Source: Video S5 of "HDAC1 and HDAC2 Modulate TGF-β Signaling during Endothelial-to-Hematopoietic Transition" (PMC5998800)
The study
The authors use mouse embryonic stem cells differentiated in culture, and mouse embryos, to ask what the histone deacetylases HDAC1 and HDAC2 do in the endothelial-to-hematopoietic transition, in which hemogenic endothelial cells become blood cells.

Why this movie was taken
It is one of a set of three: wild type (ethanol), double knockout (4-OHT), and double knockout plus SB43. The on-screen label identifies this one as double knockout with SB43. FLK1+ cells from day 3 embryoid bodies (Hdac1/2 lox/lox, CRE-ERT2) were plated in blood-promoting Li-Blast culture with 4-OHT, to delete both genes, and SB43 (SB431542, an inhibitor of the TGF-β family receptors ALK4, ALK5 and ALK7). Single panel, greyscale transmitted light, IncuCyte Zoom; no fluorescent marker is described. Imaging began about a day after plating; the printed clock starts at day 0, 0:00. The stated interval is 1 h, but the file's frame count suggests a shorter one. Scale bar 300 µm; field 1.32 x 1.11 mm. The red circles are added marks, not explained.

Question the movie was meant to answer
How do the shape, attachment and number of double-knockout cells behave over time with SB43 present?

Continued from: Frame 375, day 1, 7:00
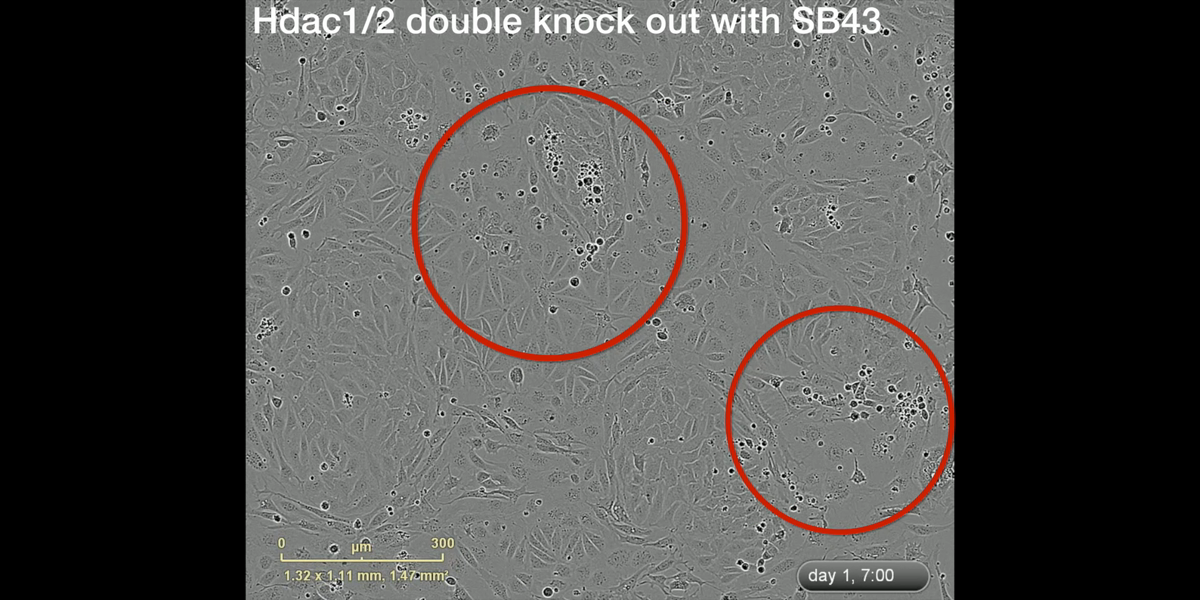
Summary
FLK1+ mesoderm normally forms an adherent endothelial-like layer, from which hemogenic cells round up and release blood progenitors. Here that layer began as separated islands of polygonal cells and spindles (day 0, 0:00). Its cells spread, migrated and probably divided, joining islands by 13:00, though parts of the larger circle stayed sparse. By day 1, 0:00 most gaps had closed, and by day 1, 7:00 a nearly continuous sheet covered the field.

Round, loosely attached cells were present from the start. In the larger circle a pair became four by 3:00, and a matching quartet lay about 100 µm away an hour later. Groups then built up above the layer, chiefly in the smaller circle and, more mixed with fine beads, on the larger circle's central island. They packed, dispersed and regrouped from hour to hour, and some respread, so their adhesion was weak and renewable, probably through actomyosin tension and adhesion turnover. The beads suggest continuing death, although several bodies that looked damaged later proved to be rounded or packed cells. No general detachment occurred.

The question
The movie answers this partly. Treated cells stay attached and cover far more area: compare day 0, 0:00, 13:00 and day 1, 7:00. A partial count of round refractile bodies, which misses many packed ones and includes some fragments, stays near 50 per mm² until about 16:00, then roughly doubles by 21:00–24:00 and levels off. This fits continuing endothelial-to-hematopoietic transition, but without markers blood identity is unproven.

The companion movies limit the claim. Knockout cells without SB43 also stay attached and spread, so attachment is not specific to SB43, but they show fewer and smaller round groups (about 50 per mm² by the same count at day 1, 7:00). That culture began sparser, so the difference only suggests a benefit. Wild-type cultures build larger, tighter round clusters later on day 1, so any rescue looks partial. In knockout cells with a caspase-3/7 reporter but no SB43, over half of the counted round bodies are positive by day 1, 4:00, against about a quarter in wild type at day 1, 2:00. Many of the round cells here could therefore be dying, even smooth ones. Deletion is not shown in individual cells.

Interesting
1. Round-cell groups persist in a few regions while their members rearrange. They could mark local hemogenic patches, or places where weakly attached or dying cells collect. Persistence: fairly sure; cause: unsure. Test: track CD41, RUNX1 and caspase reporters together with SB43, at intervals of a few minutes, with gentle washing.

2. Rounding is often reversible: a ball between the circles respreads as one cell (day 0, 5:00 to 7:00), and angular or tailed cells return among spheres (day 1, 7:00). Cells may hesitate between endothelial and blood states, perhaps because HDAC loss leaves the endothelial programme partly active, or this may be ordinary motility. Fairly sure of reversal; the explanation is speculative. Test: lineage-track single cells with VE-cadherin and CD41 labels in all three conditions.

3. Some flat cells are broad and granular, and one rounded up and became two cells that flattened again (day 0, 13:00 to 15:00), so such cells are probably not all arrested. Similar cells occur in wild type and in the knockout alone, so HDAC loss is not needed to explain them; vesicles or engulfed debris are likelier. Fairly sure of the comparison, unsure of the granules. Test: stain HDAC1/2, DNA and lysosomes, and compare their frequency at equal density.

